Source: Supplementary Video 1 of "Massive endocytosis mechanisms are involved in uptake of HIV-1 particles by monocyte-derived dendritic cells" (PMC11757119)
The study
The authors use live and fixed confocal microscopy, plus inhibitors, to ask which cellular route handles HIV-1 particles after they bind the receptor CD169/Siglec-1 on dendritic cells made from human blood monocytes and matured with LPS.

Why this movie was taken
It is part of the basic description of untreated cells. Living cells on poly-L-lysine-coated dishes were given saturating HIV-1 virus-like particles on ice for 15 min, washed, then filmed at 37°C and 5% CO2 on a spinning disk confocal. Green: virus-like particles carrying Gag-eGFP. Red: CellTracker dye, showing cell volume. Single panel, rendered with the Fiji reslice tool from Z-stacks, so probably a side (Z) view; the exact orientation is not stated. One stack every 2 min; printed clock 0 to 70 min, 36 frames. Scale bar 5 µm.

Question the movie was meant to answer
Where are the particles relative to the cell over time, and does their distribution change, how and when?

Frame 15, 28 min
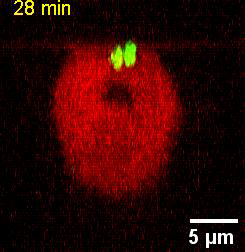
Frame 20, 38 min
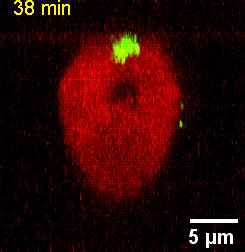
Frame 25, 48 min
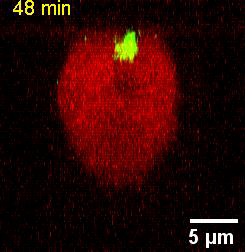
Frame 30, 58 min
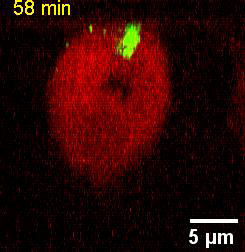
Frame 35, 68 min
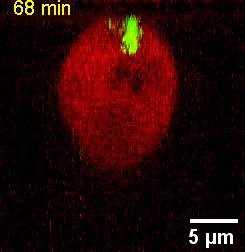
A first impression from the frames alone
A late, one-way conveyor: successive single puncta climb both opposite flanks toward the same pole long after the store is built. Seen, with approximate distances from the dish line. On the original particle-bearing flank, a punctum lies near 9 µm (38 min), 7 µm (40), 4.4 µm (42) and perhaps, very faintly, 2 µm (44). On the opposite flank, one candidate goes from about 5 µm (48) to 3.4 µm (50) and the face edge (54), and another from about 7 µm (52) to 1.5 µm (60). All candidates run poleward at roughly 0.7-1.2 µm/min, and no clear track runs away from the pole. The notes treat these tracks singly. Together they suggest that the surface keeps converging on one pole from both sides for at least 20 min after the bulk has gathered. Rigid cell rolling would move opposite flanks in opposite directions. Inference: isolated small puncta move as fast as the large patch did, so flow may not need a large receptor cluster and may be a constitutive cortical or membrane treadmill that particles merely report. Identity across 2-min gaps is uncertain.

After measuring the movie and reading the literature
Stray virus-like particles keep drifting toward one pole
In the one human dendritic cell that could be tested, leftover HIV-like particles on opposite sides of the cell kept moving along its surface toward the side holding the main particle store, about twenty minutes or more after that store had formed.

When a dendritic cell meets HIV-like particles, it sweeps them to one side and folds them into a pocket. Here the bulk gathers within about 20 minutes. The question was whether small leftover spots go on travelling to the same place, from both sides, afterwards.

First, what could not be tested. Only one cell allows the measurement. Nothing in these movies marks actin, membrane or empty receptor, so the cause is open. The pocket lies on the dish side, so 'toward the pocket' and 'toward the dish' largely coincide. Entry of late spots into the pocket is not seen.

In this cell the movement is there. Measured from the drifting dish line, with spots well above background, a right-flank spot goes from 9.3 to 6.8 to 4.5 µm at 38-42 min. The best left-flank track goes 7.6, 5.7, 3.3, 2.3, 1.4 µm from 52 to 60 min. From 30 min on, flank links are 9 poleward and 0 away, a bias not reached in 2,000 shuffles. But these come from only about five tracks, and five of five is p about 0.06. With dish-face spots included, the count is 14 poleward, 3 away, 12 still. Two of the reader's points did not hold up.

Video 2, a 3D rendering of the same cell, shows the left edge and front face moving poleward too: 26 links toward the pocket, 7 away, 12 still. That makes section-crossing unlikely, and convergence from three sides excludes drift and rolling. It is a second view, not a repeat. It also speaks against the title: spots near the far pole barely move and some links run away. 'One-way conveyor' is too strong; a biased inward stream is fair. Video 3, another cell, is sampled too coarsely to test it, and keeps scattered spots for tens of minutes.

Link speeds of 0.2-1.3 µm/min approach the roughly 1.4 µm/min of the early large patch, so continued action of the same transport is the simplest reading, as an inference. A constitutive treadmill, or independence from receptor clustering, is untested.

The paper reports migration to one pole before the pocket forms, with polarization in under 5 min, and shows this cell only to 32 min. The 2023 eLife study states progressive polarized movement toward the compartment. Single virions riding surface flow at about 2 µm/min are known for HPV. The 2011 Traffic live-imaging paper could not be opened and may show the same. I class this as a single-cell new case of a known kind.

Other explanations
1. Different particles crossing the section by chance (about 10%): would give balanced directions; shuffling and the rendering of the whole visible surface argue against it. For it: about 5 tracks only, identities over 2 min unproved, some Video 2 links surely mismatched.
2. Stage/focus drift or rigid rotation (under 3%): drift tiny and corrected; opposite flanks and front face converge.
3. Cell settling or rounding dragging its surface toward the dish (about 10%, may contribute): the store is on the dish side. Against: the outline changes little at 38-60 min while one spot goes about 7 µm in 10 min. For: on the dish face, motion toward the store is only slow.
4. Unbiased diffusion with capture at the store (about 15%): should give many outward steps; near-monotonic tracks argue against it. For: outward and still links in Video 2.
5. Sedimentation of loose aggregates (under 3%): spots hug the outline; loose particles would diffuse away within 2 min (inference).
6. New particles landing from the medium: may supply late spots; does not oppose poleward motion.
The rivals can act together, so the figures are rough.

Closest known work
Nearest opened: PMC10065798 (passages), eLife 2023. Same: virus-like particles on mature DCs; states that binding 'is followed by a progressive polarized movement of the viruses toward the VCC', citing Hyun 2008 and Izquierdo-Useros 2011; by 30 min a ring within 4 µm above the basal membrane; Rho activity falls, and Rho activation delays polarization. Differs: fixed-cell distributions for this stage. What is left as new: single-spot tracks, with speed, still going poleward on several sides after the bulk has gathered, in one cell.
PMC2515344 (opened, passages), 2008: HIV on mature DCs on poly-L-lysine goes from even distribution to one region in 90 min, actin dependent; the compartment releases and re-incorporates single virions during T-cell contact. Stragglers are not tracked in the passages read.
PMC3335875 (opened, passages): random, polarized and sac-like patterns; no live tracks in the passages read. It cites Izquierdo-Useros 2011 (Traffic, 'Dynamic imaging of cell-free and cell-associated viral capture in mature dendritic cells'), the likeliest prior report, not found in the search and not opened.
PMC4356592 (opened, passages): compartment formation; nothing on late tracks in what was returned.
PMC2518865 (opened, passages): HPV-16 on HeLa protrusions moves toward the cell body at 2.2±0.8 µm/min with actin retrograde flow, and cites the same for retroviruses. Same kind of directed surface transport, somewhat faster; different cell, virus and structure.

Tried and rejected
Automatic dish-line finder failed at two frames and near the top edge late in the movie; values there were set by hand. Raw image-y motion rejected because the field drifts. The 'time-reversed' column in a check is only the other tail of the same shuffle, not a control. The flank-only test leaves out spots within 12 px (1.25 µm) of the dish line, where the away and still links lie; the all-spot result is therefore given beside it. Video 3: a first script failed; the circular profile shows the cap growing to about 60-65 min, with scattered spots opposite in most frames to 85 min and none beyond 90 deg at 90-95 min, but the circle fit was poor early, its radius wandered (45-56 px) and the plane may shift, so neither repeat nor absence is claimed. Scattered spots persisting there for tens of minutes are, if anything, against rapid clearing in every cell. Automatic cap location in Video 2 was unstable (caught the time stamp); a fixed cap position was used. The reader's 44-min point on the right and 54-min link on the left were not confirmed.

